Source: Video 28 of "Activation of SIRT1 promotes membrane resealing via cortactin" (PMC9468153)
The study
The authors injure the plasma membrane of cultured muscle cells with a laser, follow dye entry, and test the roles of the deacetylase SIRT1, its activator resveratrol and the actin-binding protein cortactin.

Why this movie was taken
It belongs to a set testing resveratrol with or without cortactin knockdown. From the order in the text, these are C2C12 mouse myoblasts given control siRNA for 48 h and treated with resveratrol (30 or 50 µM, the paper gives both; 12 h); the paired movie is the vehicle (DMSO) control. Green is FM 1-43, a membrane-impermeable dye in the medium, used to report dye entry into injured cells. Single confocal view, 100x objective. A 1 x 1 µm spot on a concave, free cell edge is hit with a 405 nm laser (15 pulses, 20 s in total). Imaging is every 5 s for 20 s before injury and for 4 min after. No clock, scale bar or injury mark is visible in the two frames seen.

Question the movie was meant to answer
After a laser wound, does FM 1-43 signal change in the injured cell, where, and over what time?

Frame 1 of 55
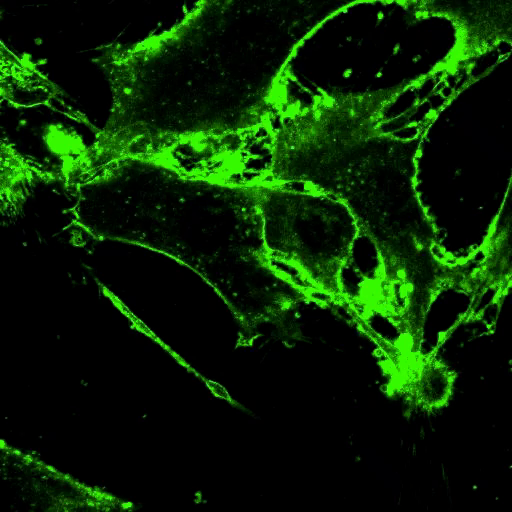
These are probably C2C12 myoblasts, muscle precursors whose plasma membrane must reseal quickly when torn. FM 1-43 slips into the outer leaflet of that membrane and fluoresces in lipid, but it cannot cross an intact bilayer. A wound lets it reach internal membranes, so a cytoplasmic rise reports entry, and a plateau would suggest that entry has slowed or stopped, although the dye can also saturate. In other work, calcium flowing through a tear recruits annexins and vesicles, while cortical actin is cleared and rebuilt. Cortactin supports branched actin through Arp2/3, and its deacetylation by SIRT1 favours actin binding; resveratrol is used here to push that pathway while cortactin is presumably still present.

The cells appear to be in their pre-injury state. The central cell keeps the dye out: its concave free edge is a thin, continuous labelled line, and its interior is dark apart from scattered puncta, probably endocytic vesicles or surface spots. That edge probably hangs under tension between adhesions, and it is a plausible target, though nothing marks the site. Much stronger signal in neighbours, at cell contacts and in a rounded cell probably reflects folded or overlapping membrane, although earlier dye uptake is possible. Those areas are therefore poor baselines for new entry.

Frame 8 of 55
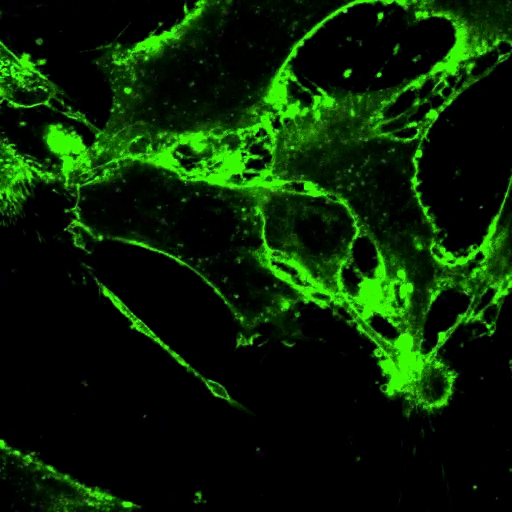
The central cell may be starting to respond to injury at its concave free edge. Near the adhesive corner, a short stretch of the FM 1-43-labelled edge thickens and brightens progressively over the last few frames, with faint signal spreading just inside it, while the rest of the edge stays thin. This fits dye entering through a small tear and labelling membrane beneath it, and it falls about when the protocol would deliver the laser. Local folding, or vesicles gathering at the edge, could look the same, so the wound site is provisional.

The deeper cytoplasm remains dark, so any entry is still confined to the cortex, and it is too early to judge resealing. The edge keeps its curve, so the cell has not collapsed or visibly lost its anchorage. At the adhesive corner, a small membrane loop lengthens and changes shape, starting before the edge brightens clearly; this is probably ordinary actin-driven ruffling. Neighbouring cells show no comparable rise.

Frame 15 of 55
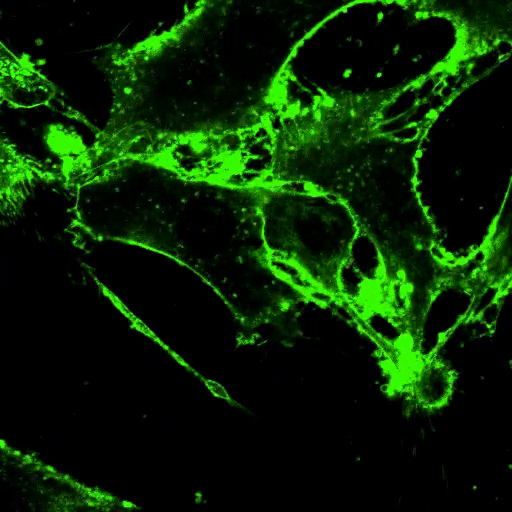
The central cell is taking up FM 1-43 at its concave edge and the dye is now spreading inward. After the first abrupt step, the stretch near the adhesive corner keeps brightening more slowly, by about a fifth over 35 s if frames are 5 s apart. The thin haze beneath it has meanwhile widened into a fan reaching roughly half a nuclear diameter into the cytoplasm. The fan is faint and graded, brightest at the edge, as expected if dye enters at one point and partitions into internal membranes on its way in.

The nucleus stays dark, which fits a lipid dye that finds little membrane there, and the cytoplasm on the far side of the nucleus has not gained signal. A small real wound is now the best reading: a fold could brighten the edge but would not readily send a gradient into the cytoplasm. Entry has not yet stopped, so nothing shows that the wound has sealed, and resveratrol's contribution cannot be judged without the vehicle control.

The edge keeps its curve, so its anchorage seems intact. The membrane loop at the adhesive corner shrinks and breaks up, and small ruffles at the opposite corner rearrange, probably through ordinary actin turnover. The neighbours show no such spreading haze.

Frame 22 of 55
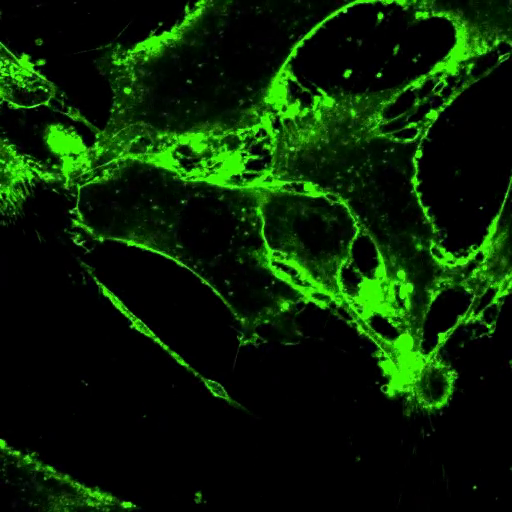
The central cell continues to take up FM 1-43, and over roughly another 35 s the dye moves further in. The wound stretch of the concave edge goes on brightening at about the same rate as in the previous interval. The haze behind it deepens by nearly as much again and now fills the cytoplasm between the edge and the near side of the nucleus, while the nucleus itself stays dark and the cytoplasm beyond it gains nothing. This steady, one-sided advance argues against a simple fold and against a wound that sealed at once. It does not look like a large open tear either, because the signal stays faint and graded. Slow continuing entry, or dye already inside moving between internal membranes, would both give this pattern.

The outer face of the wound stretch is beginning to look slightly uneven, perhaps the start of membrane remodelling there.

At the opposite corner, the ruffles rearrange and a fine process appears, pointing into the cell-free space. It could be a filopodium built by actin polymerization or a retraction fibre, and nothing links it to the injury. The edge stays anchored at both corners.

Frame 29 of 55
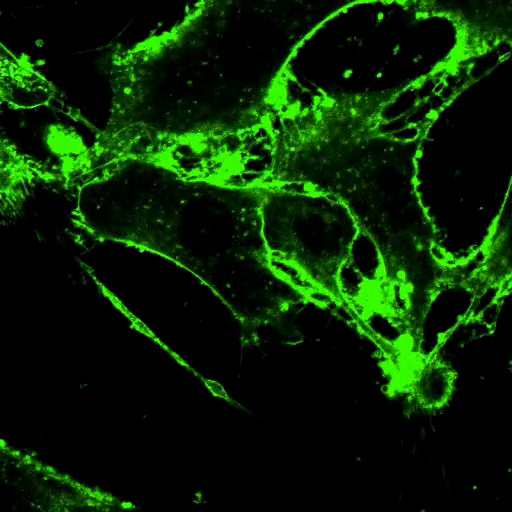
The central cell is slowing its uptake of FM 1-43, nearly two minutes after the first visible rise. The wound stretch of the concave edge gains only about half as much signal as in the previous interval, and the haze behind it deepens at about half its earlier rate, though it still creeps past the near side of the nucleus. The nucleus stays dark. With dye presumably still in the medium, and most of the wound area short of the display limit, this slowing fits a wound that is closing; in other myoblasts a plateau of this dye is taken as successful repair and an unabated rise as failure (PMC7432481). It has not fully levelled off, so residual entry or redistribution of dye already inside remains possible.

The wound stretch has grown small bumps on its outer side. In laser-injured C2C12 cells of an earlier study, vesicles gathered and fused under the injured membrane and formed a convex patch over it (PMC6594621). These bumps could be a small version of that, or ruffles or folds; they are too small to tell.

The cell keeps remodelling both corners: ruffles change shape, and the fine process at the far corner shifts and fades, perhaps retracting or leaving the focal plane. The middle of the free edge moves very slightly outward, while the edge stays anchored at its ends.

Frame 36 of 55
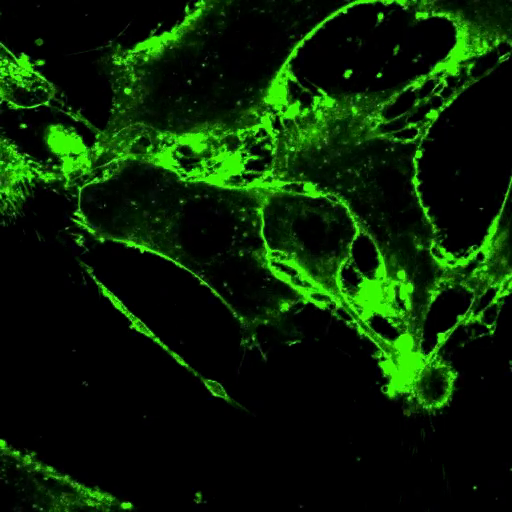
The central cell has nearly stopped gaining FM 1-43 at the wound stretch itself, about two and a half minutes after the first rise, yet the haze in the cytoplasm behind it still deepens and widens slowly. That split is informative: with the wound edge almost level, the slow spread is probably dye already inside passing between internal membranes, with any remaining entry small. A slow leak cannot be ruled out. The nucleus stays dark, the cytoplasm beyond it gains nothing, and the discrete puncta mainly shift position, as small vesicles do.

The bumps on the wound stretch persist in nearly the same places, which favours stable folds or attached membrane over vesicles being actively shed. The free edge keeps creeping outward, by less than a tenth of a nuclear diameter so far. It moves more along its middle than at the wound, so the creep looks like a general easing or slow protrusion of the edge and not a bulge at the repair site.

Actin-driven remodelling probably continues at both corners. Ruffles beside the wound rearrange slightly, and at the far corner the cell now shows a short, slender process beside the faint one seen before, either a new filopodium or one that moved into focus.

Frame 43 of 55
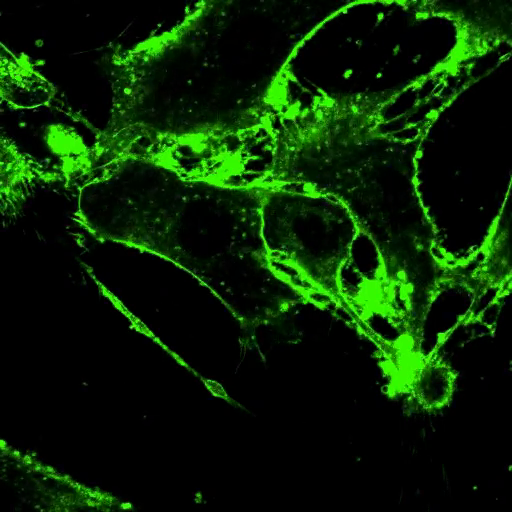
The central cell holds the wound stretch of its edge level through this interval, about three minutes after the first rise, and the FM 1-43 haze behind it deepens only slightly. The front between wound-side cytoplasm and the rest of the cell body keeps softening, as dye already inside would do while it spreads among membranes; the nucleus stays dark and the cytoplasm beyond it shows little change. A level wound edge with a decelerating haze fits a small wound that has closed, or nearly so, but sealing is still inferred from dye alone.

The small bumps on that stretch remain attached and, if anything, look slightly flatter, with no clear sign of shedding. Specks that appear just outside the edge in single frames are more likely particles drifting in the medium than released repair vesicles.

At the far corner, the cell's short, slender process dims while neighbouring fine processes bend slightly, so it may be thinning or leaving focus. Ruffles beside the wound barely rearrange. The middle of the free edge creeps outward a little further, while the adhesions at its ends hold.

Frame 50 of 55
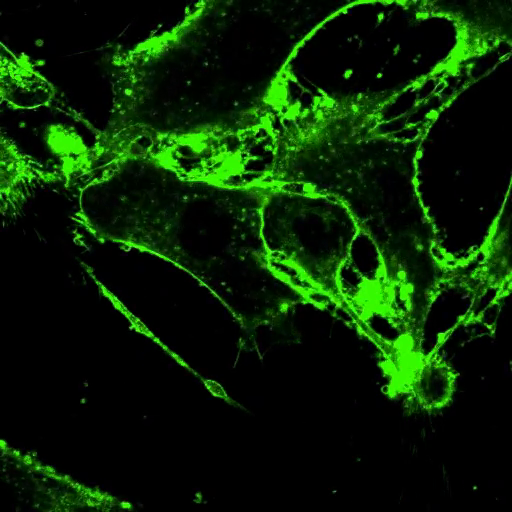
The central cell remodels the membrane on the outer face of its wound stretch while FM 1-43 at the wound edge stays level. More than three and a half minutes after the first rise, a small curled loop emerges over the last few frames, just beside the largest of the earlier bumps, which itself persists. The loop stays attached. It could be a ruffle or fold pushed out by actin, or a small bleb where membrane has loosened from the cortex. In breast cancer cells, damaged membrane is shed within about 2-15 min of wounding with the help of ESCRT-III (PMC6491720), but no release is visible here.

The cytoplasmic haze behind the wound gains only a little more and the nucleus stays dark, so the loop is not accompanied by visible reopening of the barrier. Similar loops rearrange at the adjacent adhesive corner, which favours ordinary ruffling. At the far corner, fine processes become straighter and clearer, either extending or moving into focus, and the free edge stays anchored at both ends.

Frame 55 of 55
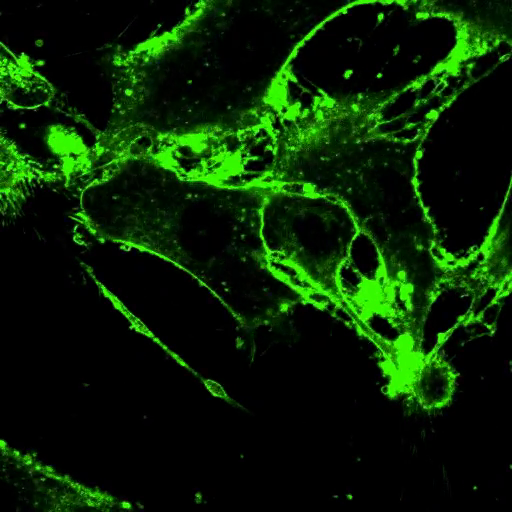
The central cell ends the recording with FM 1-43 uptake essentially level, about four minutes after the first rise. The wound stretch has held steady since well before this interval, and the haze in the cytoplasm behind it now barely gains. What entered has stayed on the wound side: a graded haze extends about one nuclear diameter from the wound, while the nucleus stays dark and the cytoplasm beyond it has gained almost nothing. A small wound that closed over the first two minutes or so, followed by slow spread of trapped dye, fits best. A trickle of late entry cannot be excluded, and any resveratrol effect needs the vehicle control.

The curled loop on the outer face stays attached and closes into a more compact ring, so no shedding is seen. Membrane curls at the adjacent adhesive corner also keep changing shape, again favouring ordinary ruffling.

At the far corner, the cell quickly loses its pair of straight processes: within about 10 s one shortens into a small clump while the other swings and then shortens slightly. Actin disassembly or lost attachment could cause this, as could movement out of focus. The concave edge stays anchored at its ends, although its middle has moved slightly outward since the start.

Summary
The plasma membrane of these probable C2C12 myoblasts normally excludes FM 1-43, so a tear should let the dye label membranes inside. In other work, repair combines calcium entry, annexins, vesicles and rebuilding of cortical actin; none of these is labelled here. The central cell keeps its concave edge thin and its interior dim through frame 5. At frame 6 a short stretch near one adhesive corner abruptly brightens, and the dye then spreads inward as a faint, graded haze. Assuming 5 s per frame, the wound stretch gains half its total rise within about 20 s of that frame and is nearly level by frames 29–33, about two minutes on. The haze reaches the near side of the nucleus around frame 22, spreads ever more slowly to about one nuclear diameter from the wound, and is almost level at frame 55, about four minutes on. The nucleus stays dark and the cytoplasm beyond it gains almost nothing. Small outward bumps form on the wound stretch from about frames 22–24, and a loop appears beside them at frames 46–50 and stays attached. A small wound that closes within minutes, with trapped dye then redistributing, fits best.

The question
Yes, for this cell. FM 1-43 signal rises at one stretch of the central cell's concave edge and in the cytoplasm between that stretch and the nucleus. It starts at frame 6; frames 1, 8, 15, 22 and 55 show the sequence best. Average haze signal in that cytoplasm roughly triples, with about half of the gain by frame 22, while the nucleus, the cytoplasm beyond it and dim areas of neighbouring cells show no such rise. Some neighbouring edges brighten slowly, but without a point source. The two recordings numbered on either side of this one also show a local rise at a free edge starting by about frames 6–8, which supports a real laser hit here. The wound is unmarked, and sealing is inferred from the plateau; slow residual entry could contribute to the late haze. Those two recordings end with dye over a wider area, at least twice as large near the wound, but their treatments are not labelled in the frames and gain, wound size and cell shape may differ. One cell cannot show what resveratrol or cortactin did.

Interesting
1. The cell remodels the outer face of the wound stretch: small bumps from about frames 22–24, then an attached loop beside the largest bump (frames 46–55). In an earlier study, laser-injured control C2C12 cells formed a convex membrane patch over the wound (PMC6594621), so this could be a small repair protrusion, but also a bleb or ordinary ruffle. Confidence that both form is high; a link to repair is weak, because the adjacent corner makes similar curls. Test with labelled actin, annexin and ESCRT-III, plus mock-irradiated edges.

2. The cell's free edges shift slowly. The concave edge moves outward by up to about a tenth of a nuclear diameter, more along its middle than at the wound, while the short side margin beside the corner changes from spiky (frame 1) to smooth and rounded (frames 29–55) and moves slightly inward. This could reflect changed cortical tension or lost adhesions. Confidence is moderate for the changes and low for an injury cause. Test with paxillin and myosin reporters and uninjured controls.

3. The far corner replaces a ruffled membrane patch (frame 1) with fine processes (frames 22–51) that later shorten. These could be filopodia or retraction fibres. Confidence is moderate for remodelling and low for mechanism, since focus may contribute. Test with z-stacks, labelled actin and Arp2/3 inhibition.

